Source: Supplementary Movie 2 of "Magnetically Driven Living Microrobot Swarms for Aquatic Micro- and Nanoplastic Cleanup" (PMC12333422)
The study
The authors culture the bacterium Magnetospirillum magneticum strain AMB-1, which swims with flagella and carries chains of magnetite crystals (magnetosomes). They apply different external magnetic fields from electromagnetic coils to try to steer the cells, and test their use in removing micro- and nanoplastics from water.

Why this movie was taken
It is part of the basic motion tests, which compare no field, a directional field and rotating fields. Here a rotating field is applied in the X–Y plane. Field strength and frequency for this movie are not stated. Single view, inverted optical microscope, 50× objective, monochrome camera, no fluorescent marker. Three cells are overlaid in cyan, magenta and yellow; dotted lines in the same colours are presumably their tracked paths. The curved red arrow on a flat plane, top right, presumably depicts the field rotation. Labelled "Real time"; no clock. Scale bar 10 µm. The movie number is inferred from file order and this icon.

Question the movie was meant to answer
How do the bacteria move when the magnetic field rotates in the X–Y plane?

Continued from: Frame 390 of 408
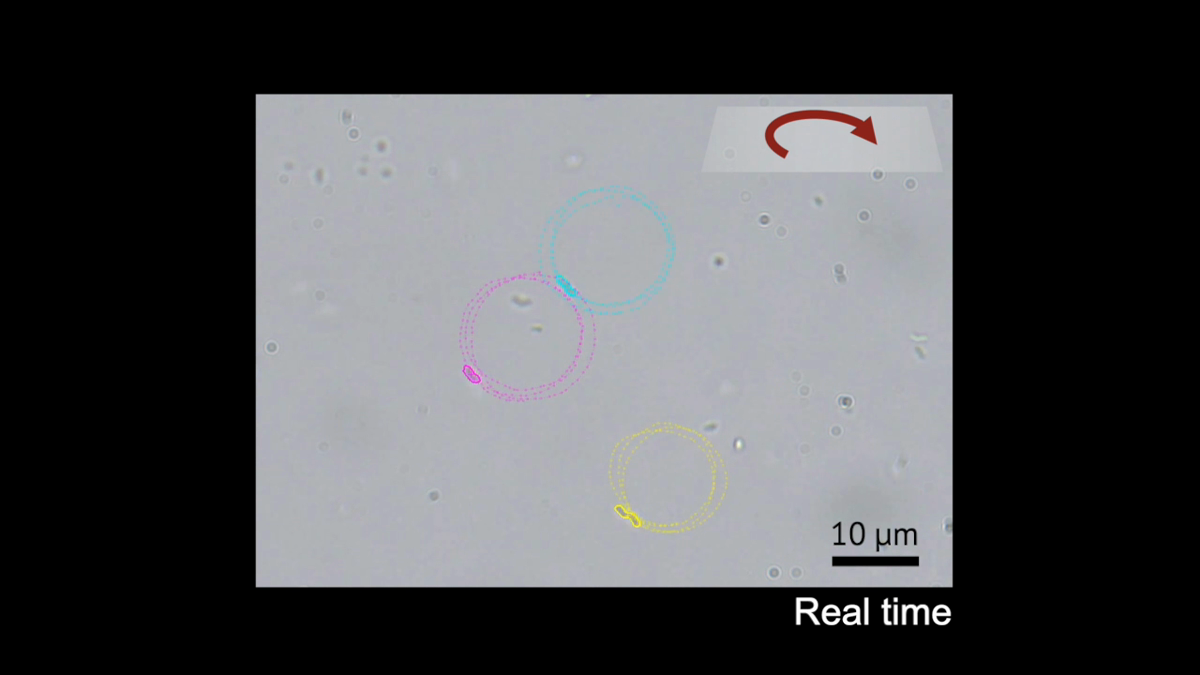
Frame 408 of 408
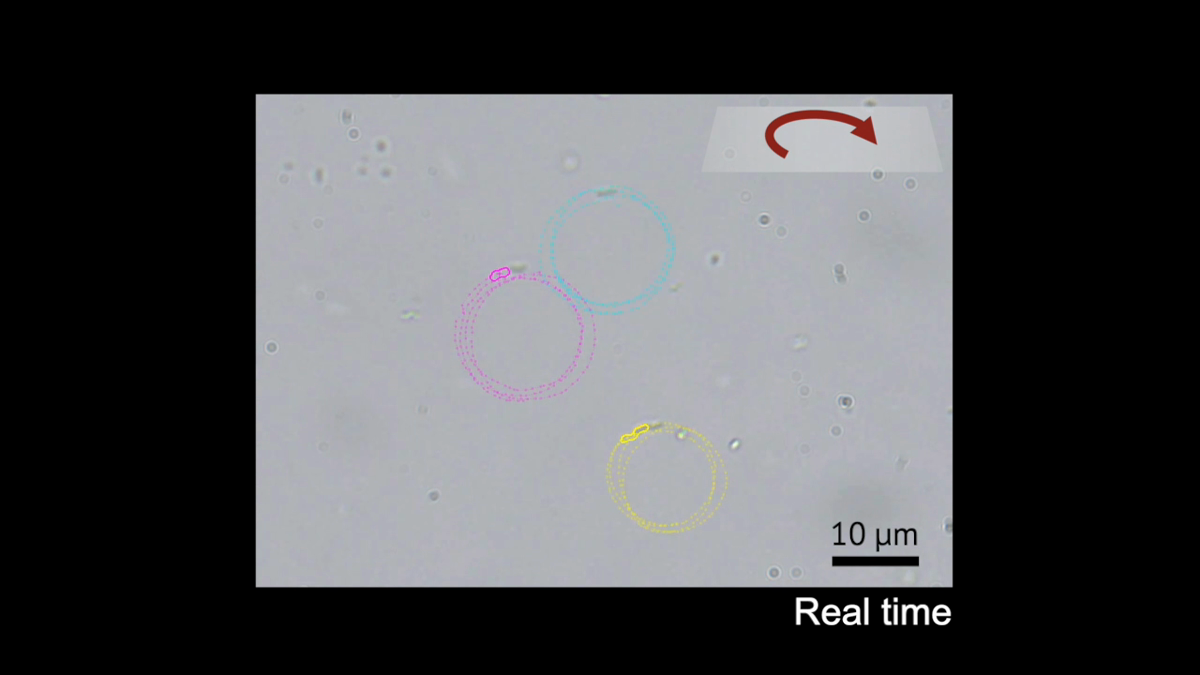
The tracked bacteria keep circling in step with the rotating field to the end, now about 3.5 turns since release. Each body turns another 120 to 130° clockwise, again about 7° per frame. The two faster cells swim roughly 15 µm and the longest about 12 to 13 µm. One cell's outline disappears and the other two finally stop, but the bodies swim on along their loops, so the overlay ended and not flagellar thrust.

The pale swimmer meets a tracked cell, whose outline briefly spreads over both, and the two continue without obvious deflection, probably because they are at different depths. It covers about 13 µm almost straight, though the field should by then have been pulling it clockwise if it shares the tracked cells' polarity. This weakens my step-out interpretation; its earlier veer may have been spontaneous. Another untracked cell swims about 10 µm nearly straight on the arrow's side of the field, while its neighbours there still loop in step with the tracked cells.

The movie therefore shows flagella driving steerable cells around loops while magnetic torque sets their heading, but not every swimmer follows.

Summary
*Magnetospirillum magneticum* AMB-1 combines two systems: flagella push the cell, while an external field can turn its magnetosome chain and therefore its body. The opening (frames 156–230) is a held image, so its stillness reveals nothing about the cells. Motion begins at frame 231. By frame 243 the three tracked cells swim and turn clockwise together, with their bodies along their paths. By frame 265 each has passed the top of its loop, and by 294 has started a second. At frame 408, about 5.9 s after release if the video runs at 30 frames per second (my assumption), they have made roughly 3.5 turns. Turning holds near 7.2° per frame, about 0.6 revolutions per second, without reversal. Speeds are roughly 26 µm/s for two cells and 22 µm/s for the longest, giving loops about 14 and 12 µm across. Successive loops shift by about 1 µm, so the field apparently sets heading but does not hold position. At least three untracked cells loop in step with them through the movie, partly outside the field of view. At roughly 22 to 37 µm/s, their loops are about 12 to 19 µm across, as expected when the turning rate is shared and thrust sets the radius.

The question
In a field rotating in the X–Y plane, steerable bacteria swim in repeated, nearly circular loops on a shared heading, and do not spin in place. Frame 243 shows the first shared arcs, 265 most of a loop, and 294–408 the repeats. The population is split: swimmers either turn near the shared rate or go nearly straight, with few between. This clip has no field-off period, but in the paper's no-field movie the swimming paths I could follow run in many directions and none turns clockwise at this rate. With the shared headings, that favours magnetic steering over surface-induced circling. The field's frequency is not stated, so locking below step-out remains an inference, and the step-out limit was not tested.

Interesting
1. Several motile cells barely follow the field, including the wavy rod, the pale swimmer and one that crosses most of the view in a straight line at about 25 µm/s. They may have few or disordered magnetosomes; in an earlier study of AMB-1 biobots, bacteria without magnetosomes did not follow the swarm (PMC10016748). That they do not follow is fairly certain; the cause here is a guess. Tracking single cells across field strengths, then imaging the same cells by electron microscopy, would test it.

2. At least six loopers share a heading to within about 15°, and I found none looping in the opposite phase. They probably share a swimming polarity relative to their magnetic moments, although other work describes cultured *Magnetospirillum* as showing no preferred polarity (PMC10016748). Confidence is moderate, since few cells were followed. Scoring all swimmers after field reversals, under controlled oxygen, would test this.

3. The longest cell swims slower yet turns at the same rate, so its loop is smaller. It also trails the other two by a steady 8 to 11°, in body axis and path alike, as expected if extra length adds drag without matching magnetic torque. Its pinched outline may mean it is dividing. The slower speed and the lag are well supported, the cause is not. Following cells through division with labelled flagella, while measuring length, speed and lag, would test it.

